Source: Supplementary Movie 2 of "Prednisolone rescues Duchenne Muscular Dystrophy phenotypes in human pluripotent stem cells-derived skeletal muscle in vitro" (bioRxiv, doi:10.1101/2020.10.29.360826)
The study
The authors turn human induced pluripotent stem cells into skeletal muscle fibres in culture and compare fibres with and without dystrophin, the protein missing in Duchenne patients, and with and without the glucocorticoid prednisolone.

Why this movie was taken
It belongs to the force measurements. Muscle fibres were grown for a week on thin gelatin cantilevers (cut 5 x 2 mm), fixed at one end, then peeled free so they can curl. They are seen from above in bright field, with no fluorescent marker; the film's projected length is used to calculate contractile stress. Upper right: uncorrected patient line (UNC-KCTi). Lower left: same line with prednisolone (UNC-KCTiP). Lower right: CRISPR-corrected line, no prednisolone (Cor-KCTi). KCTi is the differentiation medium with a TGFβ inhibitor. Upper left: stress (Pa) against time for Unc-KCTi (red band), Unc-KCTiP (yellow) and Cor-KCTi (grey); bands show standard error. Electrical field stimulation at 99 Hz starts at about 2 s; the time axis runs 0 to 8 s. Scale bar 1 mm.

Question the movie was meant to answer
How do the films of each group behave before and during stimulation, and do the groups differ?

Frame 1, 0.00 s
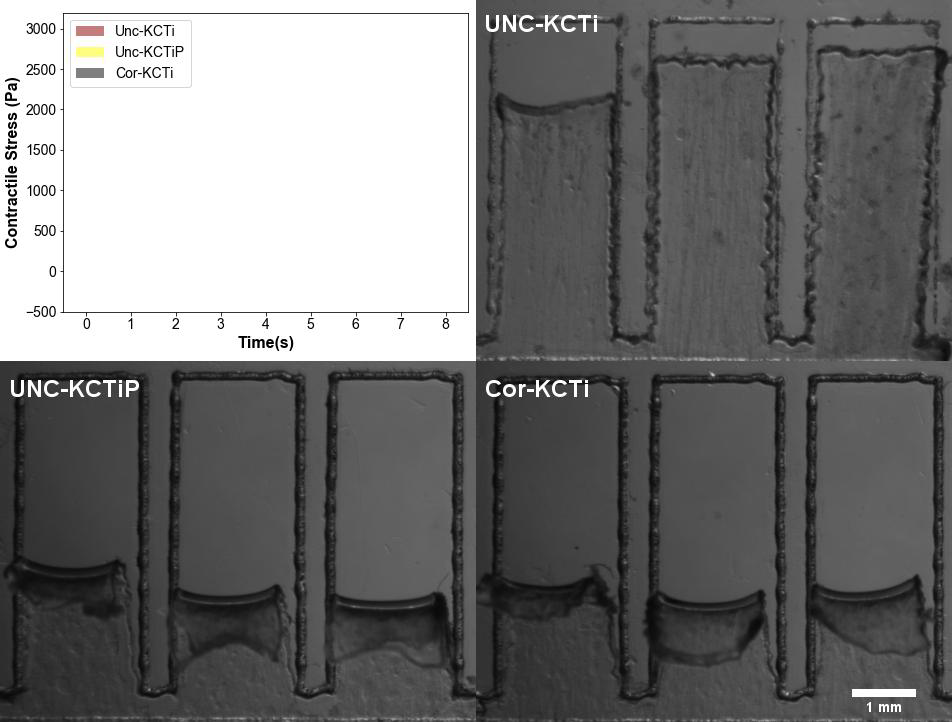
Each film is a small artificial muscle: human iPSC-derived fibres adhere to a thin gelatin strip anchored at one end, so when they shorten they bend the strip and reduce its projected length. Normally, depolarisation of the fibre membrane releases calcium from the sarcoplasmic reticulum, and myosin then pulls on actin. Dystrophin helps carry that force by linking cortical actin to the membrane complex that grips laminin outside. At 99 Hz, twitches should fuse into a tetanus, so the test asks how much extra force the fibres generate without dystrophin, with prednisolone, or after gene correction.

Stimulation has not begun and no stress is plotted, yet the groups already differ at rest. The untreated patient fibres bend their films only modestly, leaving roughly three-quarters to nine-tenths of the cut length projecting, with lengthwise striations that are probably aligned fibres. The prednisolone-treated and corrected tissues hold their films strongly curled, the free ends folded back toward the base and only about 30 to 40% of the length still projecting. This suggests higher resting tension, probably from basal actomyosin activity and cell traction; passive force from differentiated myotubes is known to bend cantilevers before any stimulus (PMC9126583). Differences in cell coverage, matrix or film stiffness could contribute. Strong curl is not a fixed result of prednisolone: in the study's companion recording, treated films of two other dystrophin-deficient lines rest mostly extended. Resting curl alone does not tell us how these fibres will respond to stimulation.

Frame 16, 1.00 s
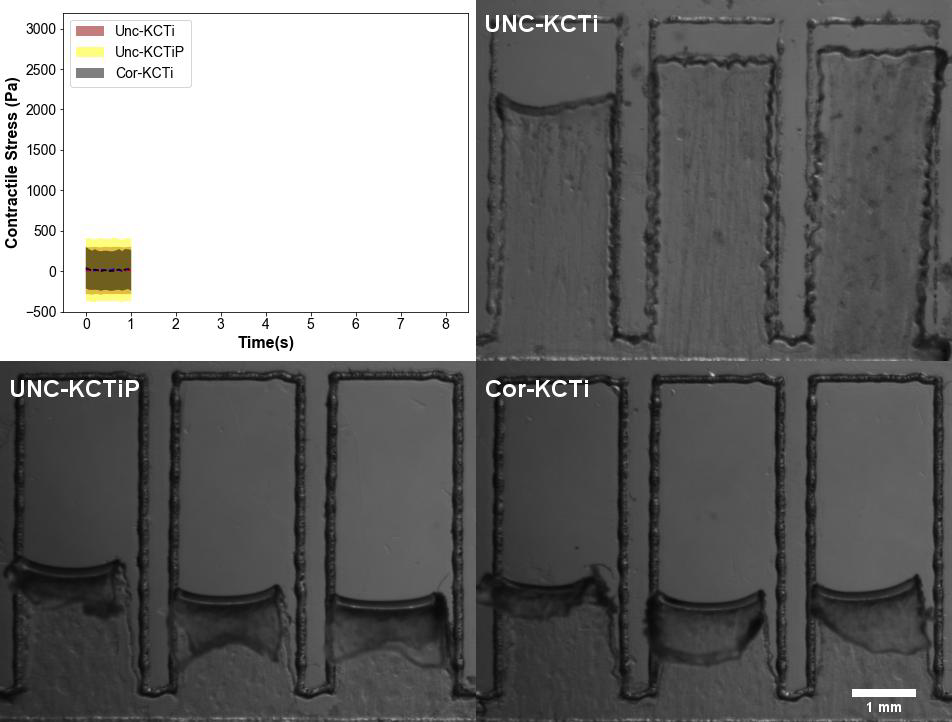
The fibres in all three groups are mechanically quiet. Over this second before stimulation no film twitches or creeps: the curled prednisolone-treated and corrected films hold their bend, and the untreated patient films stay nearly flat. That steadiness fits a sustained, passive or slowly regulated tension (resting actomyosin, cell traction, matrix stiffness) rather than repeated calcium-driven twitches, which would make the free edges jerk. Spontaneous twitching could still occur less often than this short window can catch.

The mean stress stays close to 0 Pa in every group despite their very different resting curl. The trace has therefore probably been zeroed to each group's resting state, so it will report the added, evoked stress and leave out the standing tension. The error bands, roughly ±250 to 400 Pa and widest for prednisolone, keep almost constant width, which points to steady variation between films rather than fluctuating contraction. Any later rise must be judged against that spread.

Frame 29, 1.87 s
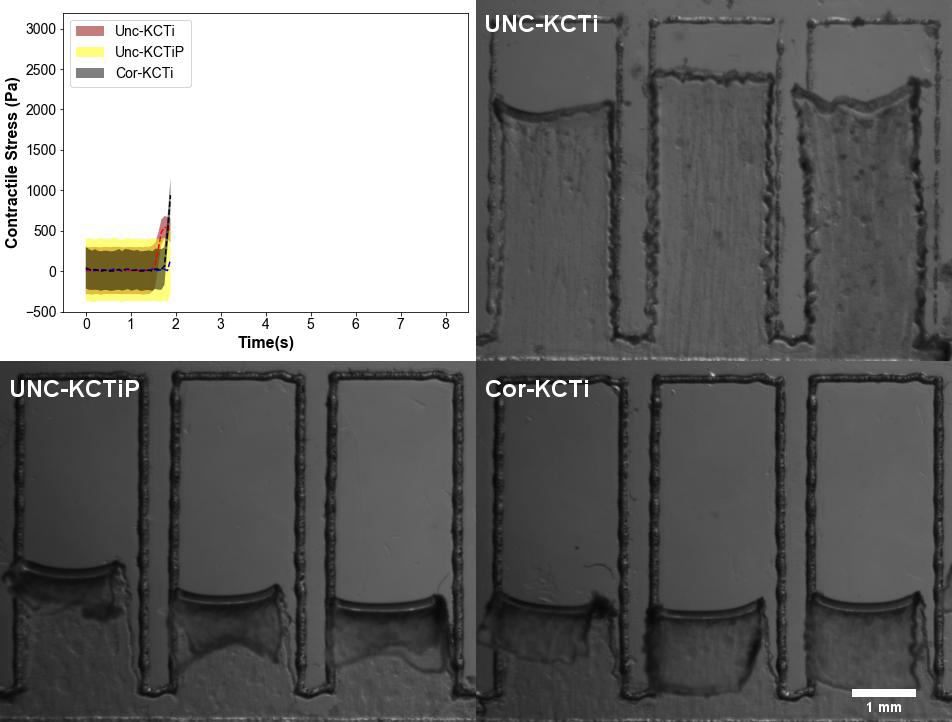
The fibres are now contracting in response to stimulation. Untreated patient fibres pull first, from about 1.5 s. Their rightmost film shortens by roughly 0.8 mm with a buckled free edge, the middle by 0.3 mm and the leftmost by under 0.1 mm, so evoked force varies greatly between tissues. Their mean stress climbs to roughly 550 Pa and is already levelling, and the two weaker films have just passed their peak, at about 1.8 s, and begun to lengthen. Fibres without dystrophin can therefore still couple excitation to contraction, but these two tissues show no plateau.

Corrected fibres start near 1.75 s and reach about 900 to 950 Pa within roughly 0.15 s, still rising, as all three free ends swing further toward the base. The prednisolone-treated films have barely moved and their mean is just leaving zero. The smooth rise of the corrected films fits fusing twitches, with calcium released faster than it is cleared. The early turn in the weaker untreated films suggests fibres that cannot sustain that release.

The staggered onsets probably reflect separately recorded films with imperfectly aligned stimulation, since films within each recording start nearly together and excitation-contraction coupling normally takes only milliseconds to tens of milliseconds. Prednisolone's effect cannot be judged yet.

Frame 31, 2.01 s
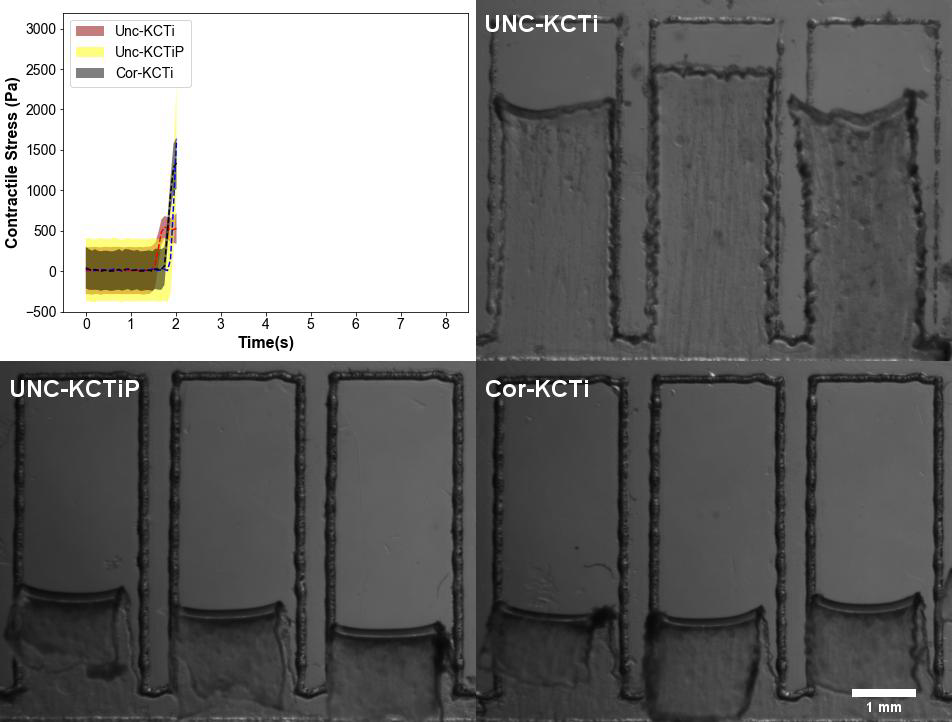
The prednisolone-treated fibres now contract forcefully: their mean stress climbs from about 100 to 1600 Pa in 0.14 s, passing the corrected fibres, which are at their peak near 1350 Pa. All three treated films bend almost together, the rightmost slightly ahead and the middle last, as their free ends sweep further toward the base. Such a steep climb fits repeated calcium release recruiting cross-bridges faster than they can relax, while the fibres take up slack in themselves and the gelatin.

Untreated patient fibres hold near 530 Pa on average, but this hides opposite behaviour. Their rightmost film shortens a further 0.2 mm, while the middle and leftmost films have already given back roughly 40 to 50% of their shortening. In those two tissues the response looks like a brief contraction rather than a held tetanus.

Prednisolone does not repair the dystrophin gene, so the treated fibres probably gain force another way, such as larger or better-surviving myofibres or firmer anchorage. In myotubes converted from a patient's fibroblasts, prednisolone increased myotube area and laminin and reduced cell death (PMC6287205); these frames cannot tell which applies here. The treated group's error band is very wide, so its lead over the corrected fibres is not secure. In tightly curled films, small changes in projected length can also represent large changes in stress.

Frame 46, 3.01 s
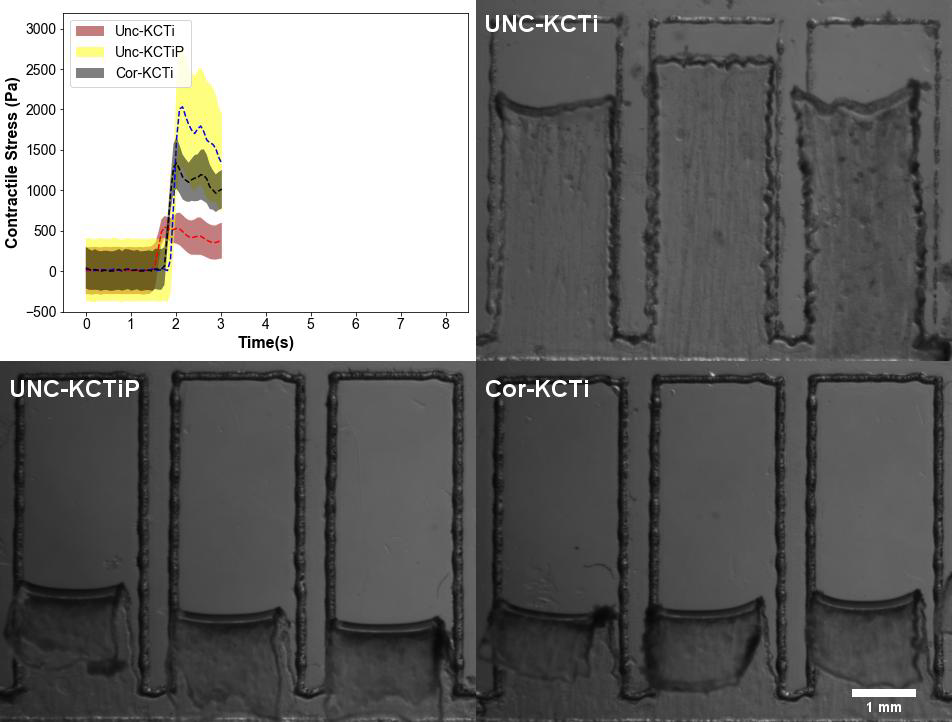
The fibres in all three groups have passed peak force, but they fail to hold it in different ways. The middle and leftmost untreated films relax almost fully by about 2.5 s and stay there, so these tissues gave only a brief contraction; the group's remaining stress, down from about 530 to 370 Pa, is carried among the visible films by the rightmost one. No treated or corrected film drops out like this. Prednisolone-treated fibres peak near 2050 Pa at about 2.15 s and fall to about 1350, and corrected fibres drop from roughly 1350 to 1000. The untreated deficit therefore lies both in the force reached and, in two of three tissues, in holding it.

Sodium-channel inactivation or falling calcium release could weaken a tetanus this quickly at 99 Hz. Potassium build-up outside the membrane could add to this, though in muscle it is often too small to explain force loss alone (PMC10615939).

The decline is rippled. Several films let out and tighten again every half second or so, with crests near 2.5 s in five of the nine. Neighbours in one dish are out of step: the leftmost corrected film crests near 2.5 s and the middle one near 2.7 s. Shared stimulation should move neighbours together, so the waves more likely arise within each tissue, perhaps as groups of fibres lose and regain excitability.

The treated and corrected error bands overlap, but both now sit above the untreated band.

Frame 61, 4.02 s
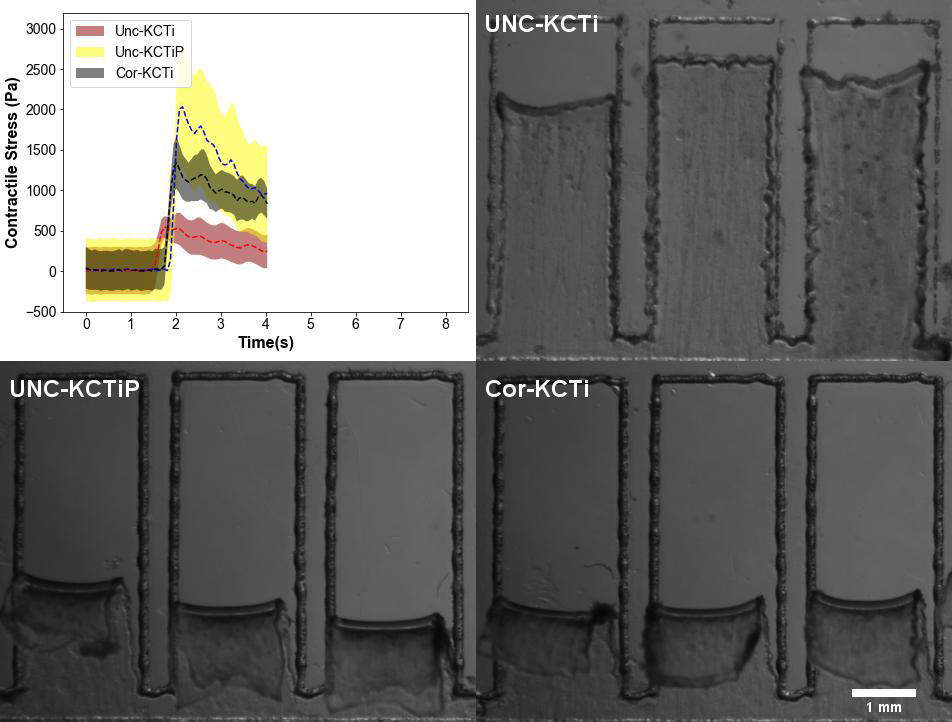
The fibres in all three groups keep losing force, and they lose it in waves. Prednisolone-treated fibres fall from about 1350 to 950 Pa and untreated ones from about 370 to 250, both less than half their peaks. Corrected fibres average near 850 to 900 Pa, almost two-thirds of theirs, but partly because some tissues contract again: the middle corrected film tightens near 3.5 s, and the leftmost lets out until about 3.5 s, then bends back by nearly 0.1 mm and crests near 3.95 s. The corrected mean rises briefly with it, so its apparent steadiness at this moment is not evidence that dystrophin slows the fade.

The rightmost untreated film lengthens most, by roughly 0.4 mm, with a pause near 3.6 s, while its two neighbours stay at rest, so one visible tissue drives that group's decline. Treated films uncurl by about 0.05 to 0.12 mm, and their leftmost also re-bends near 3.6 s.

The stepped decline suggests fatigue under continuing stimulation, with some fibres dropping out and others returning, more than abrupt relaxation. Without dystrophin, a leakier membrane or weaker force transmission could hasten it, but this movie measures neither. Treated and corrected means have converged, and the treated band now overlaps the untreated one, so prednisolone's advantage looks clearest early in the contraction.

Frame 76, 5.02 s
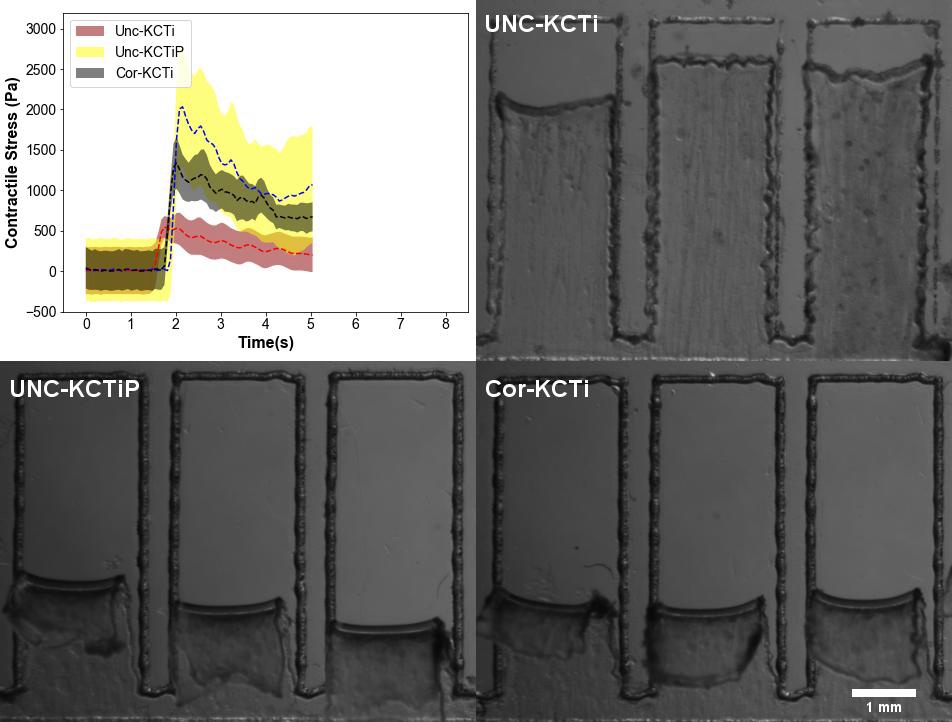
The three groups now part ways: prednisolone-treated fibres regain force, corrected fibres drop and then hold, and untreated patient fibres fade slowly. Treated mean stress dips to about 870 Pa near 4.3 s, then climbs to about 1070 Pa. Two tissues contract again: the middle film, which had uncurled until about 4.5 s, bends back by roughly 0.09 mm, and the rightmost curls about 0.06 mm further, while the leftmost lets out a little. The error band widens, so the recovery is not uniform across films. A rebound under continuing stimulation could reflect refractory fibres regaining excitability or calcium release resuming, though spontaneous contraction is also possible.

Corrected fibres fall from about 850 to 670 Pa by 4.3 s and then level off. Their leftmost film does most of the uncurling as its last wave subsides, and then nearly holds, as if calcium release and removal had reached a new balance. Corrected and treated fibres now both keep about half their peaks and untreated ones (about 200 Pa) under 40%, so treated fibres lacking dystrophin hold force as well as corrected ones. The treated band overlaps both others, so its renewed lead is not secure.

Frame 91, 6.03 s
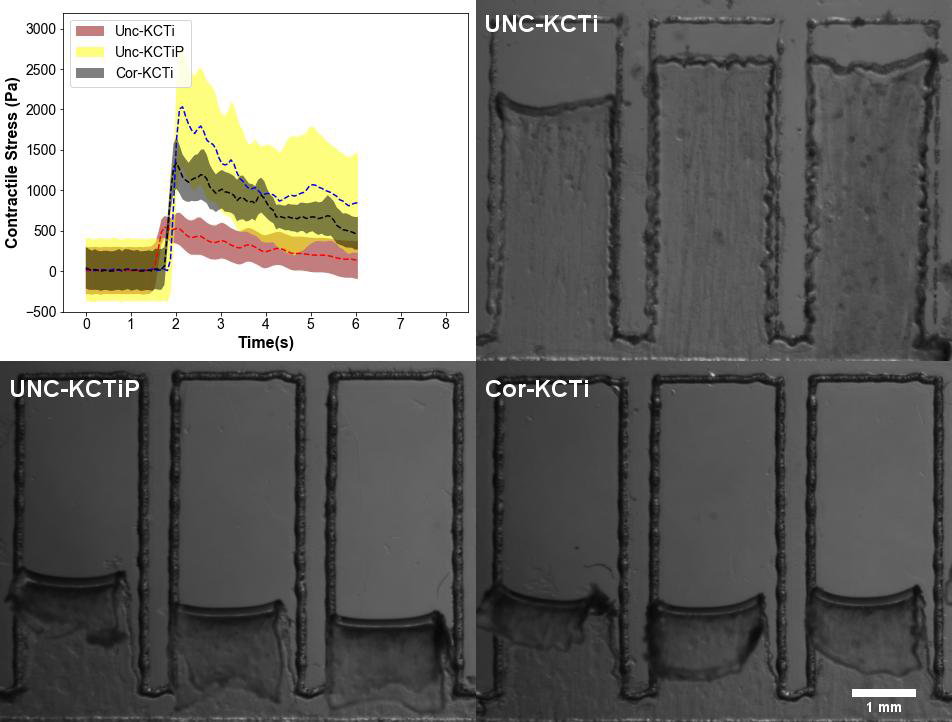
The fibres in all three groups are losing force again, so neither the prednisolone-treated recovery nor the corrected plateau lasted. Treated mean stress peaks near 1070 Pa around 5.05 s, falls to about 800 and ticks up to roughly 840. Its rightmost film uncurls by 0.1 mm and its leftmost lets out after a brief re-bend near 5.5 s, while the middle one keeps the bend it had regained. Corrected fibres hold near 660 to 690 Pa until about 5.4 s, when their middle film tightens slightly, then drop to about 470 as all three films ease. The new balance I proposed for their calcium was therefore brief at best.

Because these declines start at different times, even between films in one recording, they look more like fibres dropping out within each tissue, through lost excitability or weaker calcium release, than a shared end of stimulation.

Untreated fibres slip from about 200 to 140 Pa as the free edge of the rightmost film extends by about 0.1 mm along its whole width; the other two have long been at rest. Their error band now spans zero and overlaps the corrected band, so the benefit of gene correction, clear near peak force, is no longer secure.

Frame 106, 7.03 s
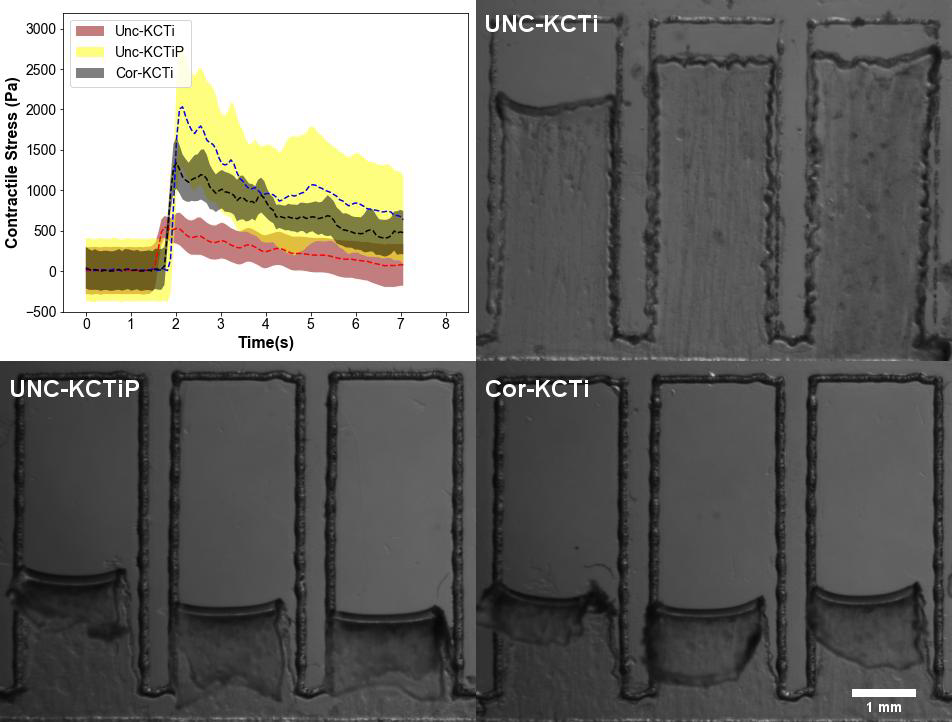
The corrected fibres stop fading and contract in small waves, while both groups lacking dystrophin keep relaxing. Corrected mean stress rises from about 460 to 500 Pa near 6.3 s, dips to roughly 400 and returns to about 480. Their error band widens with each rise, so one or a few tissues probably drive the waves, perhaps through fibres that briefly regain excitability and release calcium again. Spontaneous twitching is another possibility, though none appeared before stimulation.

Prednisolone-treated fibres fall in steps from about 840 to 650 Pa as their rightmost film uncurls slightly, leaving their mean close to the corrected one. Both groups keep about a third of their peak. Untreated fibres sink from about 140 to 80 Pa, then level off: their evoked force is nearly spent, and their films barely move. The other two groups return toward a strong resting curl, so lost evoked stress does not mean lost standing tension. All three bands overlap, so late differences remain uncertain.

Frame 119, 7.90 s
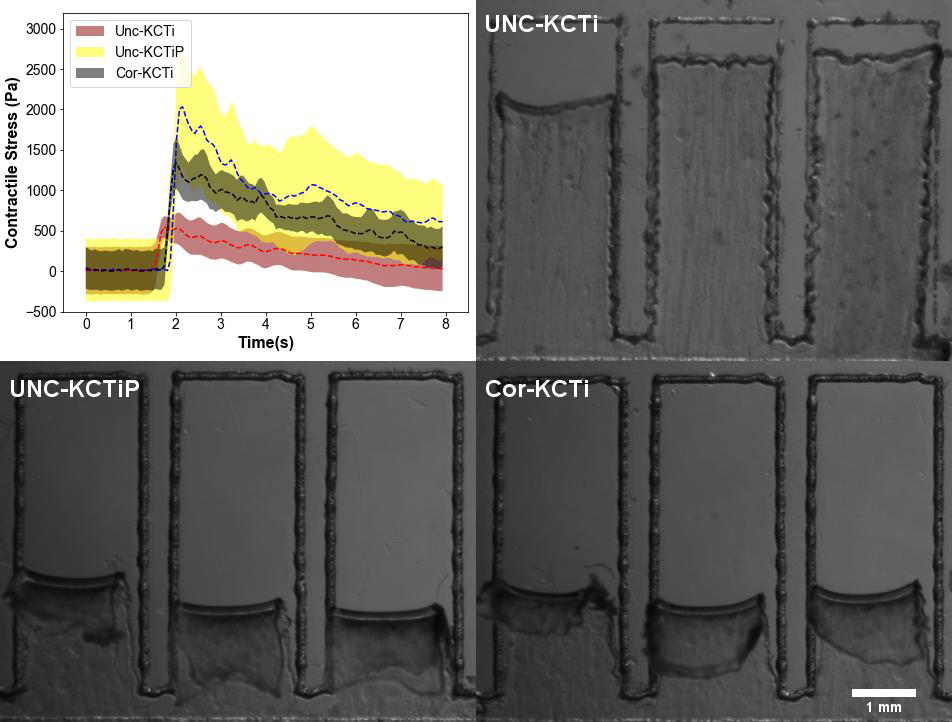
The corrected fibres relax again, so the pause in their fading was brief. Their mean stress drops from about 480 to 300 Pa by roughly 7.6 s and then levels off, as the leftmost film lets out by about 0.06 mm and the curl of the other two loosens a little. Fewer fibres are probably still firing or releasing enough calcium, so cross-bridges detach and the gelatin springs back.

Prednisolone-treated fibres lose little, wavering between about 590 and 650 Pa, because one tissue contracts afresh: the leftmost film bends back by roughly 0.07 mm near 7.6 s while the rightmost keeps uncurling. Fibres there can evidently still be activated, by stimulation or spontaneously, so their earlier loss of force was partly reversible. The group keeps nearly a third of its peak against about a fifth for corrected fibres, but its wide error band still overlaps the corrected one, so better endurance is not established. Untreated patient fibres fall to about 35 Pa, essentially baseline, as their rightmost film finishes relaxing.

Across the movie, all groups contract and fade, but corrected and treated fibres reach at least twice the untreated peak and all their visible films stay bent beyond rest, whereas two of three untreated films contracted only briefly. The strong curl outlasts most of the evoked stress, supporting a standing tension separate from the tetanus.

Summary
Stem-cell-derived muscle fibres grip a thin gelatin film, and when myosin pulls on actin they bend it. Evoked force normally follows membrane depolarisation and calcium release; dystrophin helps link the contractile machinery through the membrane to laminin. At rest (0 to 1.4 s) no film twitched, but untreated patient films were mostly extended while prednisolone-treated and corrected films were strongly curled. With stimulation, untreated fibres rose first, from about 1.5 s, to roughly 550 Pa; two of their three visible films peaked near 1.8 s and relaxed by about 2.5 s, leaving the rightmost to carry the response. Corrected fibres rose from 1.75 s to about 1350 Pa, and treated fibres from about 1.85 s to about 2050 Pa near 2.15 s; the staggered onsets probably reflect imperfect alignment of recordings. Force then fell in waves that differed between neighbouring films, with a treated rebound near 5 s. By 7.9 s evoked stress was about 600 Pa in treated, 300 in corrected and 35 in untreated fibres, probably through lost excitability or falling calcium release.

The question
The groups differ, and the movie answers this partly. Before stimulation all films are still, but treated and corrected films are far more curled (0.00 and 1.00 s). During stimulation every group contracts, and treated and corrected fibres reach at least twice the untreated peak (2.01 and 3.01 s); by 3.01 s their error bands sit above the untreated band. They also hold force better: every treated and corrected film stays bent beyond rest to the end, while two untreated films give only a brief contraction (1.87 to 3.01 s). Treated fibres have the highest mean, but their wide band overlaps the corrected one, so that ranking is not secure. Late differences (6.03 to 7.90 s) are weaker because bands overlap. With three films shown per group and no marker, the movie cannot show why the groups differ, and there is no prednisolone-treated corrected line.

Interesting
First, the strong resting curl of treated and corrected fibres outlasts most of the evoked stress. I am confident it is separate from the tetanus, but unsure whether cells or matrix hold it. In the companion movie, treated films of two other dystrophin-deficient lines rest mostly extended yet contract strongly, so curl and evoked force can come apart. Blocking myosin, then removing the cells, would separate active tension, cell traction and film stiffness.

Second, untreated films respond unevenly: the rightmost shortens by about 1 mm and relaxes over 5 s, while its neighbours shorten by 0.1 to 0.3 mm and let go within about 0.7 s. The failure to hold is clear; patchy myofibre formation or early loss of excitability is plausible, with low to moderate confidence. Calcium imaging during stimulation, followed by myosin and sarcomeric actinin staining of the same films, could test this.

Third, force fades in waves about 0.5 to 0.8 s apart early on. Neighbouring films in one dish are out of step, so I think the waves arise within each tissue and not from the stimulus, with moderate confidence. Treated tissues contract again near 5 s and 7.6 s, so some of the lost force is recoverable; fibres losing and regaining excitability at 99 Hz is a low-confidence guess. Lower frequencies, recorded stimulus timing, per-film traces and caffeine, which releases stored calcium directly, would distinguish membrane failure from calcium-release or contractile failure.

